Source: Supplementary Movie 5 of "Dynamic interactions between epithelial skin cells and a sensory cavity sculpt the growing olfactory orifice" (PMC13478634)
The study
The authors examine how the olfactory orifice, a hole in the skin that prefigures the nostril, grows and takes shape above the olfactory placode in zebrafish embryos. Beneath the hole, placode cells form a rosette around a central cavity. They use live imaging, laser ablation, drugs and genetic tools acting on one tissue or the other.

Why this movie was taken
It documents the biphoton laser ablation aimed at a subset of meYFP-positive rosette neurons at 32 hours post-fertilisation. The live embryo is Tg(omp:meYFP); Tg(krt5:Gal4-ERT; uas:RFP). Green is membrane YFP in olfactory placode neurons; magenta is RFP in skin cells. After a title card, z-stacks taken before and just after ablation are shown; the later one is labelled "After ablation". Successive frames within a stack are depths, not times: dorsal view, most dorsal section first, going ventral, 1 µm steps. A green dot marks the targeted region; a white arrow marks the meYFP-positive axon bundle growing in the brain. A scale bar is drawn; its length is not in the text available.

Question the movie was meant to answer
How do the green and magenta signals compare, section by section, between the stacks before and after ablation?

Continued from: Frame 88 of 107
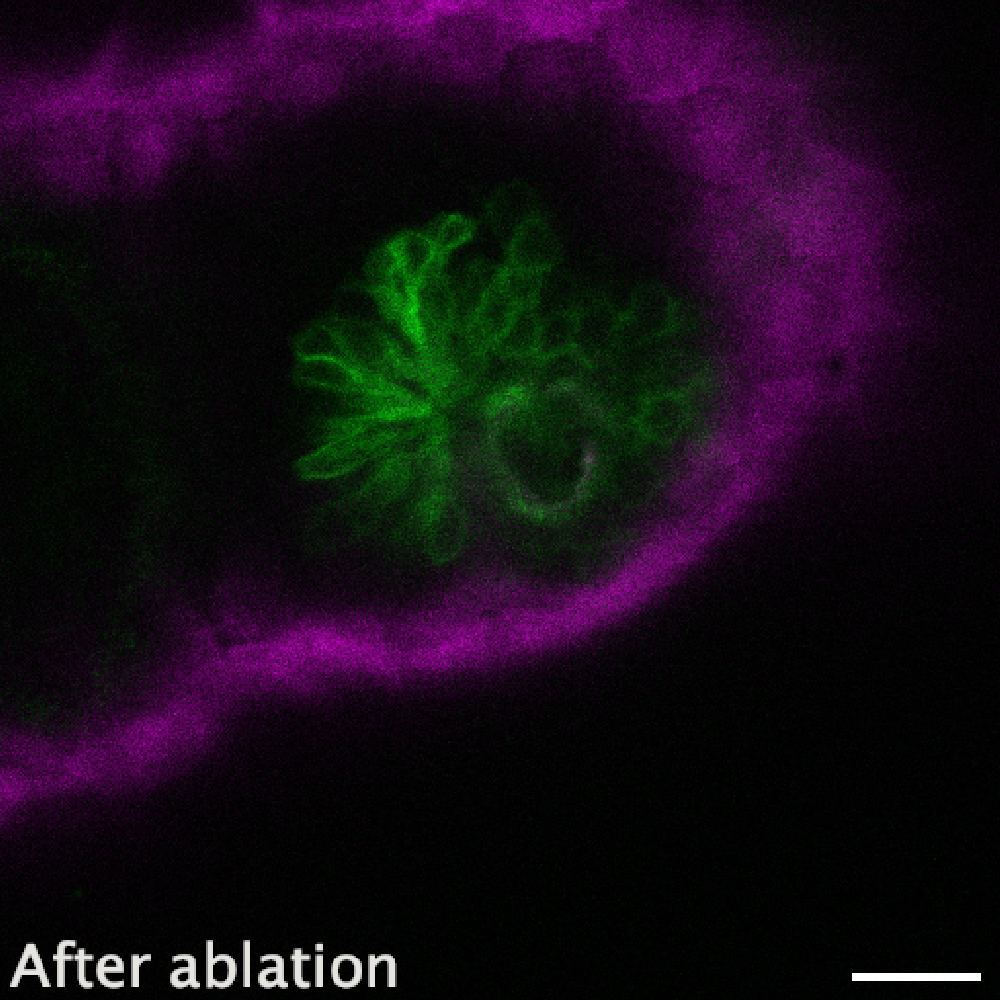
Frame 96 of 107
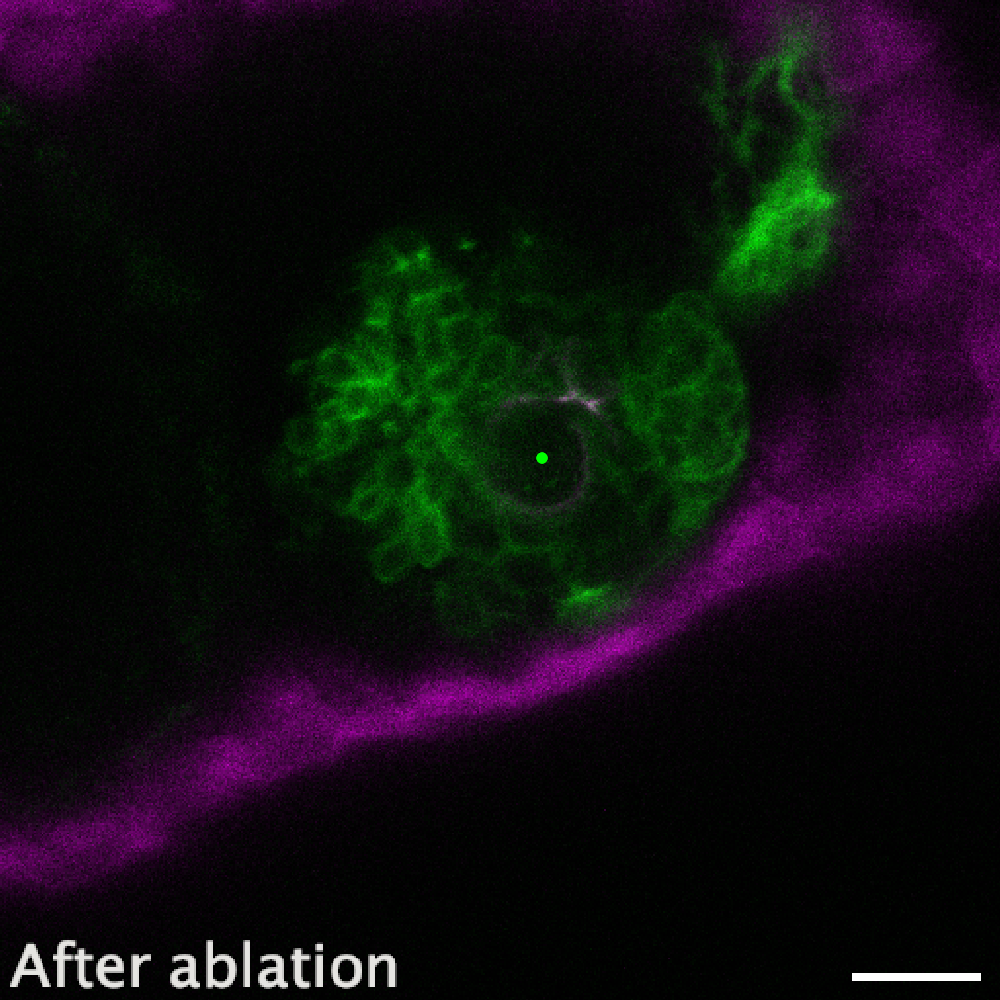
The laser has left a deep, well-bounded lesion in the placode: over 8 µm, the shell persists at nearly the same width, about 1.7 times that of the orifice, and encloses an almost empty space centred on the targeted region. No neuronal outlines remain inside, so the earlier haze was probably the lesion's upper cap, and loss of the targeted neurons now looks likelier than bleaching. The smooth, round wall fits fluid or residual gas; a cavitation bubble itself lasts only microseconds, but gas bubbles can outlast it (PMC9643501). A small branched structure at its edge, bright in both channels, is probably damaged material squeezed between cells.

The cavity has pushed its surroundings. Neurons between it and the eye keep closed outlines but lie farther from the lesion than before, by roughly 10–20% of its width, and 1–2 µm more dorsally, while the axon meshwork has hardly moved in depth. Such expansion would also explain the raised skin. The second group still forms a tightly packed, smoothly bordered cluster.

The axon meshwork sharpens in the brain and tapers toward the second group, much as before ablation. Axons cut off from killed cell bodies could keep their YFP for some time, so this does not show that all remain connected. The skin stays continuous alongside.

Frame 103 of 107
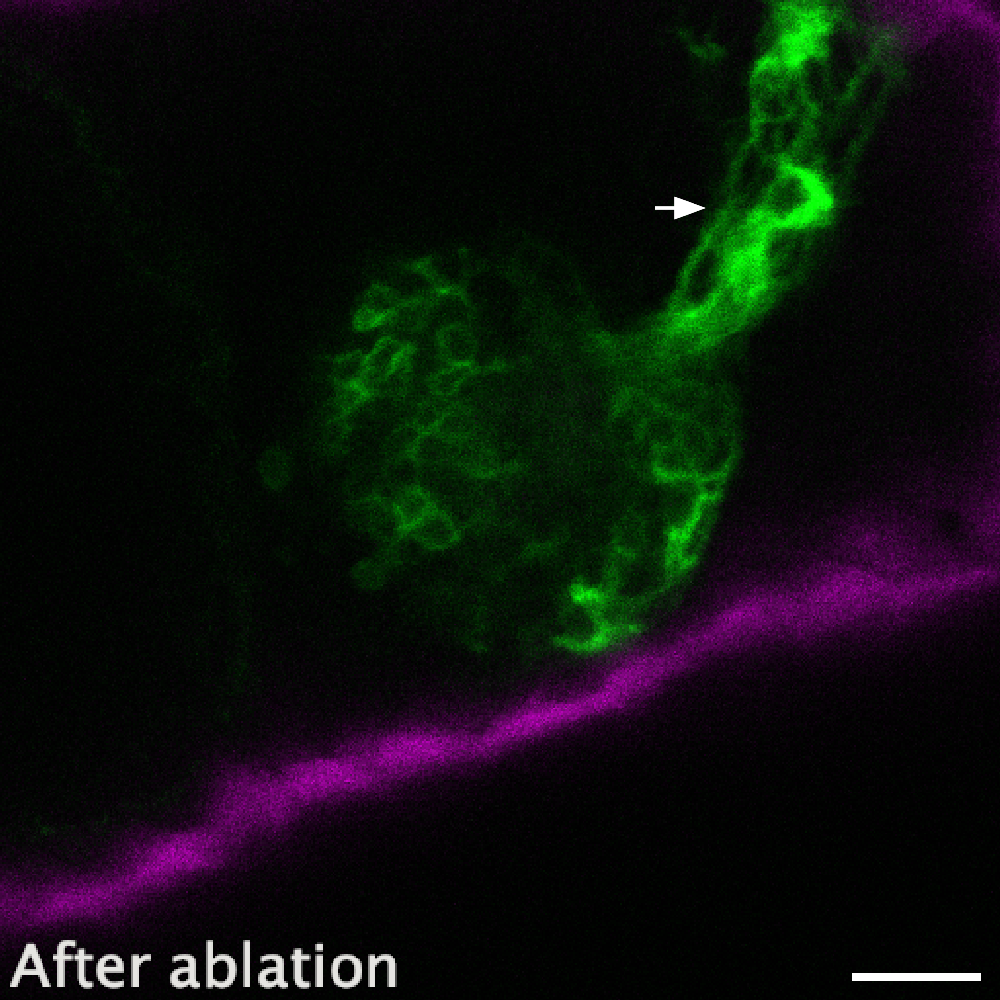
The lesion has a floor, and the axon bundle still joins the placode below it. The shell and its branched debris dim by half within the first 3 µm of this 7 µm descent and are gone by about 5 µm, so the cavity is closed at the bottom and roughly 12–13 µm deep. Beneath it, meYFP is dim with few outlines, although closed cell outlines lay there at matched depths before. Signal on this side is about 35–40% lower, against about 10% or less in neurons away from the lesion and in the bundle, so depth and general bleaching do not explain it. Cells or processes below the cavity were probably lost or displaced too, unless the cavity above scatters light and shades them.

Neurons on the side away from the lesion keep closed outlines, and the bundle broadens until it meets the placode beside the second group. Its strands part around cell-sized unlabelled spaces, with no beading or breaks. That argues against gross damage to the bundle, although cut axons usually take hours to fragment in other systems.

The strands along the second group's border and the labelled structure beside the skin reappear as before ablation, and the RFP-positive skin remains continuous.

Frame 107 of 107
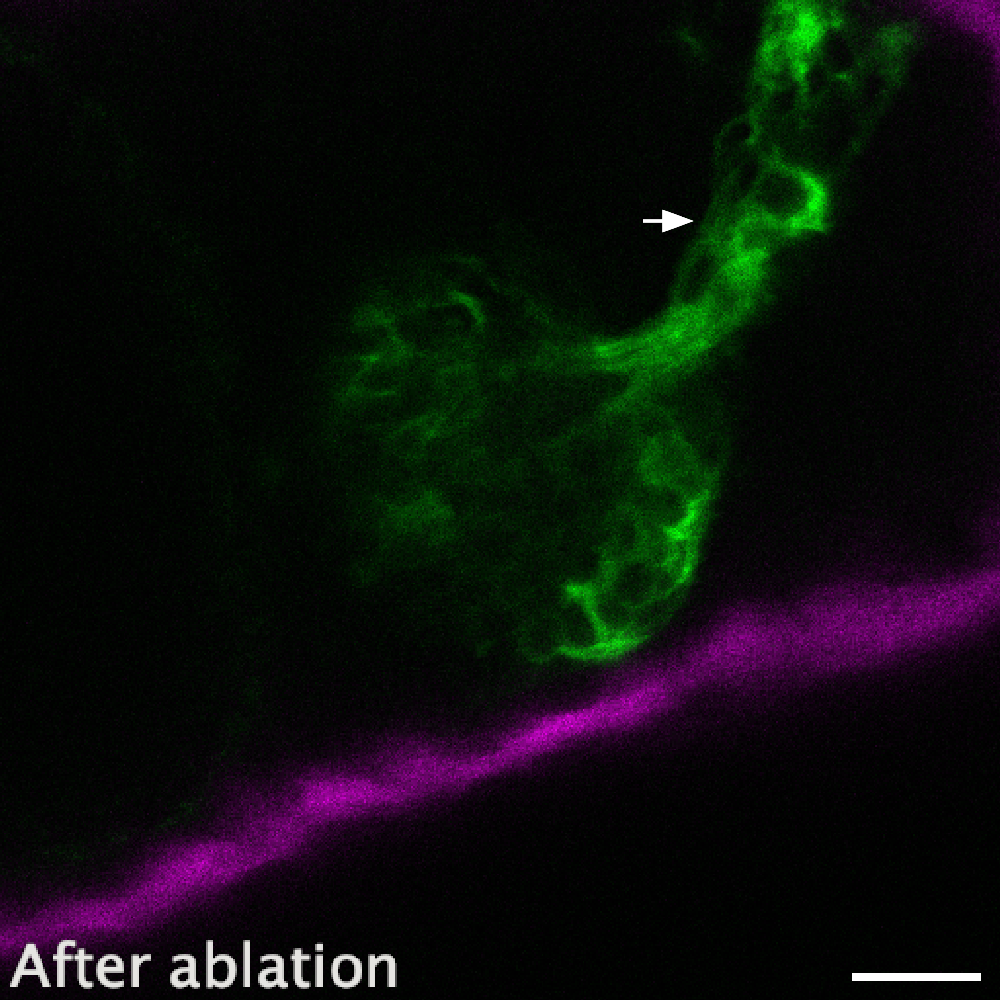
The surviving axon pathway still reaches into the placode beneath the lesion, though its finer roots look reduced. Over these last 4 µm, the meYFP bundle sharpens into parallel strands that continue under the rosette. A thinner root splits off toward the second cell group, fainter than at matched depth before, and a faint strand arcs along the rosette's brain-facing side. The bright YFP dots that lined that side, taken as axons cut across, are not seen now. Some axons from the targeted sector may therefore be lost or displaced, while others still share the one exit; some remaining axons may belong to killed neurons and have not yet broken down.

Closed outlines on the side away from the lesion give way to short streaks and haze, as they did before ablation where the plane left the cell bodies. Under the lesion, meYFP is about a third lower than at matched depth, while the bundle has lost only a few per cent. Deeper damage there is likely, with shading by the cavity as the alternative.

Beside the skin, bright membranes again open around cell-sized dark spaces, and the RFP-positive skin stays continuous. Compared section by section, the main change is a local neuronal lesion under raised but unbroken skin; its later effect on the orifice would need further imaging.

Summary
Olfactory placode neurons send dendrites up to a shared apical centre beneath the skin orifice and axons down into a common bundle to the brain. The movie shows one embryo at about 32 hpf, before and just after ablation; frames within each stack are depths, not times, and sections 44 frames apart match.

Before ablation (frames 21–64), krt5:RFP skin cells surround a small, round, tapering opening (frame 32). Dendrites converge on it (frame 38), lead to cell bodies deeper down (frames 42–53), and axons gather into a bundle (frames 59–64). Skin and neurons thus meet at the hole, where force could pass between them, although no force is measured.

After ablation (frames 65–107), a round shell about 1.7 times as wide as the orifice and 12–13 µm deep encloses a nearly empty space within the rosette (frames 86–99). The targeted neurons were probably destroyed. Neighbouring neurons are pushed outward and 1–2 µm dorsally, and the skin above is raised about 2–4 µm but unbroken. New YFP-positive material sits in the mouth of the orifice (frames 66–77). Dendrites in other sectors still converge (frame 83) and the bundle persists (frame 107), but cut axons need not have fragmented yet.

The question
The movie answers this clearly for gross anatomy, partly for cell death. RFP: the skin sheet, its mosaic of cells and the orifice are preserved; the hole is within about 5% of its earlier width in the skin (frames 33 and 77) and about a tenth wider deeper down (39 and 83). YFP: over about a third of the circle, dendrites near the hole are already dimmer by roughly 20–45% (39 and 83), while the opposite sector is unchanged. Deeper, outlines present before (frames 44–55) are lost from a local region afterwards (88–99), replaced by a shell visible in both channels. That RFP-channel signal is probably laser-damaged, autofluorescent material, not skin. Beneath the shell, YFP remains about a third lower than before, against 7–9% in the bundle at those depths, and the finer axon roots are reduced (63 and 107). Lost or displaced processes, or shading by the cavity, could explain this; bleaching alone does not.

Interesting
1. The orifice neither tears nor collapses after partial rosette loss, although the tissue below swells and lifts the skin. Surviving neurons may suffice to support it, or the skin may hold its own shape; swelling could also mask a loss of pull. Confidence is good for the skin rise, moderate for orifice width, from one embryo. Imaging the rim for hours after ablation, once swelling subsides, with off-target ablations as controls, would test this.

2. Rounded YFP-positive bodies without matching RFP fill the orifice mouth only after ablation, at up to nearly five times the earlier signal. They are probably membrane from damaged neurons expelled through the opening, which would mean that the rosette's centre is already open to the outside; shifted surface material is an alternative. Confidence is high that the signal is new, low on its origin. Fast imaging during the laser pulse, with a dye in the water, would tell.

3. The second, weakly labelled cell group beside the axon exit has a smooth outer border and few cells pointing at the centre. It may contain the ventromedial unipolar neurons that omp:meYFP also labels (PMC11666240), or obliquely cut rosette cells. Confidence is moderate. Sparse membrane labelling and three-dimensional reconstruction would distinguish these.

